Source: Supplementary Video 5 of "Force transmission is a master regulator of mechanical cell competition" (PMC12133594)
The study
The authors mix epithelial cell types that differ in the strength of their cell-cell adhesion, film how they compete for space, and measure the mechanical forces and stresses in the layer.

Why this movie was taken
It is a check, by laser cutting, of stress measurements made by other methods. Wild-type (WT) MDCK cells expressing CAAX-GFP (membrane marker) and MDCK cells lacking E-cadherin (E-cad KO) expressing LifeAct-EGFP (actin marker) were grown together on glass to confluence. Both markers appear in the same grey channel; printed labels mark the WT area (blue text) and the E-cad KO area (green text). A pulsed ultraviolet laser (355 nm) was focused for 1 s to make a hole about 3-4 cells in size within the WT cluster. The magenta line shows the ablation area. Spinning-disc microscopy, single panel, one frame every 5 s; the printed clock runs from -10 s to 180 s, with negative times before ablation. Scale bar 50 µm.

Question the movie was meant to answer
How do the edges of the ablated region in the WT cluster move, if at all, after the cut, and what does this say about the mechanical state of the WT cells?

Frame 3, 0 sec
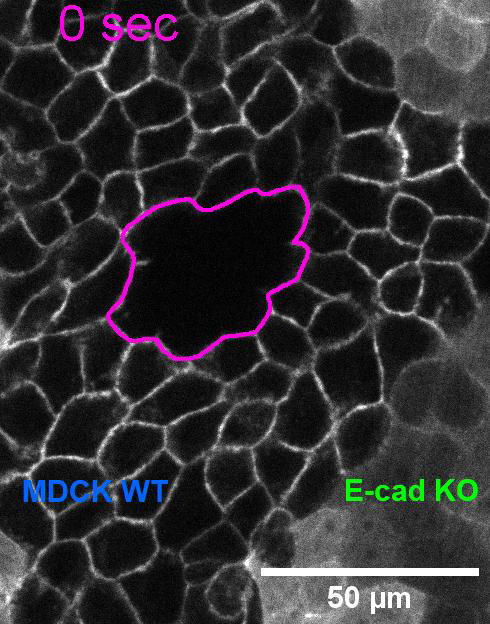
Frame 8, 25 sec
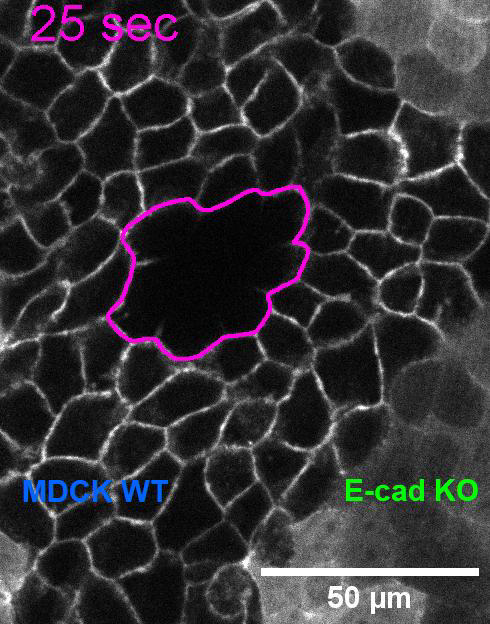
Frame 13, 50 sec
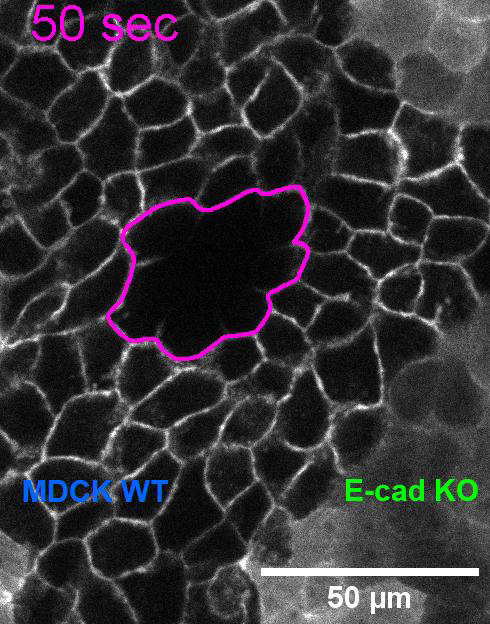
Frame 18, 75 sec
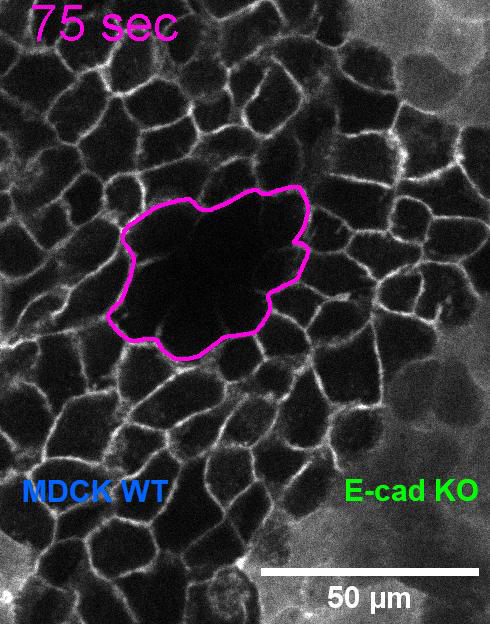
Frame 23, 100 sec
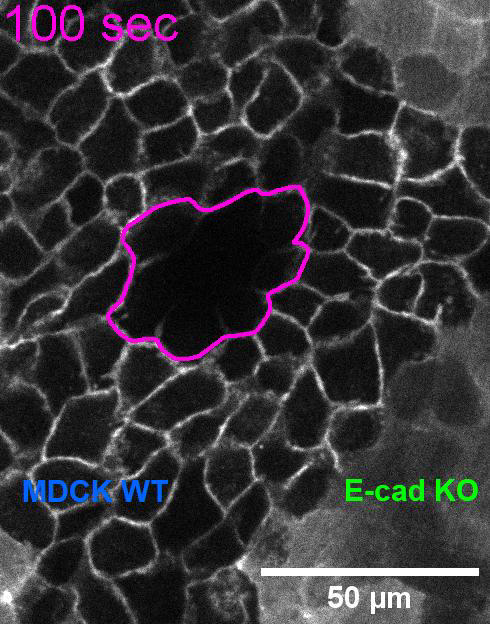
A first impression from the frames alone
Targeted cells may survive as membranes that refill with CAAX-GFP, so the cut may be partly a bleach. Seen: outlines of eight cells vanish in one step, then spurs and curved borders return from the rim along former junctions, with haze inside some lobes, while the rim stays put. Established: a lipid-anchored inner-leaflet protein diffuses laterally and cannot cross between separate cells. Inference: the marker returns within the targeted cells' own residual membrane, so those cells may remain as physical bodies and carry load. This would weaken any reading of missing recoil as a direct stress measurement.

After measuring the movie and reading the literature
Laser "hole" still contains its bleached cells
In two films where a laser was meant to punch a hole in a cell sheet, the glow was erased from eight cells each time but most cell outlines stayed in place, and in one film glow creeping back along old borders could be mistaken for tissue closing in.

Laser cutting reports tissue stress only if the cut removes material: a sheet under tension gapes, a compressed one closes in. The paper reads this WT movie as closing in. No test of membrane integrity or of load bearing was made, and neither can be made from these films.

The first reader's observation holds. Eight WT cells go dark in one frame. Label then returns along the old borders between them, advancing from the rim on 7 of 7 tracked borders and clearly on 5. At about 75-95 s the old border map fits the returning signal better than all 72 shifted copies; by the end it does not, because haze has risen. Nearby tissue moves only a few tenths of a micrometre, no more than distant tissue, except 0.9 µm inward at the upper left.

A membrane label might also spread along ghosts of dead cells. The E-cad KO film is a better test because its label has a mobile pool. Seven of eight dark cells keep readable signal. In six of those it evens out within the cell, in all seven it is kept within -10 to +16% from 20 to 90 s, and sharp steps persist at 10 of 12 borders. One cell stays uneven, two borders show no step, and the central cell is at floor and may be dead. I infer that most of these KO cells were bleached without being opened. For WT this is likely but rests on the same instrument and stated settings, not on a direct test.

The pulse was not harmless. Neighbours shifted at once in both films, KO neighbours kept moving out by about 0.6 µm, and one side of the KO rim retreated 3-4.5 µm. The KO outward recoil is therefore real: traced edge and tissue agree.

WT differs. Tracing its dark area gives an inward speed of 0.008-0.015 µm/s over 180 s, several times the tissue motion. Much of that comes late, when haze, possibly neighbours' protrusions, appears at the rim; it is weak in the first minute. Extended Data Fig. 2d places arrowheads on that side. So in this single film, apparent negative recoil need not mean compression. The other 14 WT films were not seen, and the paper's stress maps and shape-based pressure do not depend on this test.

That weak pulses can bleach without cutting is known (PMC10366990). What is new is evidence that it applies here. A dye-exclusion test, swapped reporters and a bleach-only pulse would settle it.

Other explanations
1. Neighbours' protrusions or truly inward-moving edge. For: late haze band 1-3 µm wide at the left and upper rim, -0.9 µm in the upper left, and most of the apparent hole shrinkage comes after 50 s. Against: spurs follow old borders between two targeted cells, start within 5-25 s and outrun tissue motion. About 0.1 for spurs, 0.4-0.5 for late rim haze.
2. Opened, dead cells whose remnants still join labelled membrane, so CAAX-GFP diffuses along ghosts. Not excluded in WT. Against, in KO: signal mixes and is kept in 7 of 7 readable cells, although actin-bound LifeAct could stay in an opened cell. About 0.25 WT, 0.1 KO.
3. Focus drift or light from other planes. For: uncut cells brighten inside too. Against: centre rises only 6.2 to 8.6. About 0.05 for spurs, likely for part of the haze.
4. Display scaling. Against: outside mean stays 40-46.

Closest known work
Nearest opened: PMC10366990 (keyword passages), a Drosophila recoil protocol: too little laser power "will only cause bleaching of the fluorescent signal but will not rupture the cytoskeleton". Same caveat. New here: evidence, cell by cell, that it applies to two published multi-cell epithelial ablations, with retained cell-sized compartments.
PMC12133594 (source, opened): same movies, read as recoil.
PMC10221041 (not opened): FRAP in plasma membrane, general. PMC7793866 (not opened): mobility of farnesylated GFP-PRL-1, a lead only.
No paper found that re-reads such a wound as bleaching, but searches cover titles and abstracts only.

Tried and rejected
Display scaling: rejected. Drift: about 0.3 µm, removed. Random inward lines: weak, lines near borders 4.8 against 3.4 away at frame 39; not relied on. Square-root-of-time growth: not established (exponents 0.06-0.46), so no diffusion coefficient is claimed. Label choice as the cause of the whole WT-KO difference: dropped, since KO edge motion matches tissue motion. Fusion of the two right KO cells (no step, z 1.4): equal levels by chance not excluded. Dark band outside part of the KO outline: gap or stretched cells, undecided.

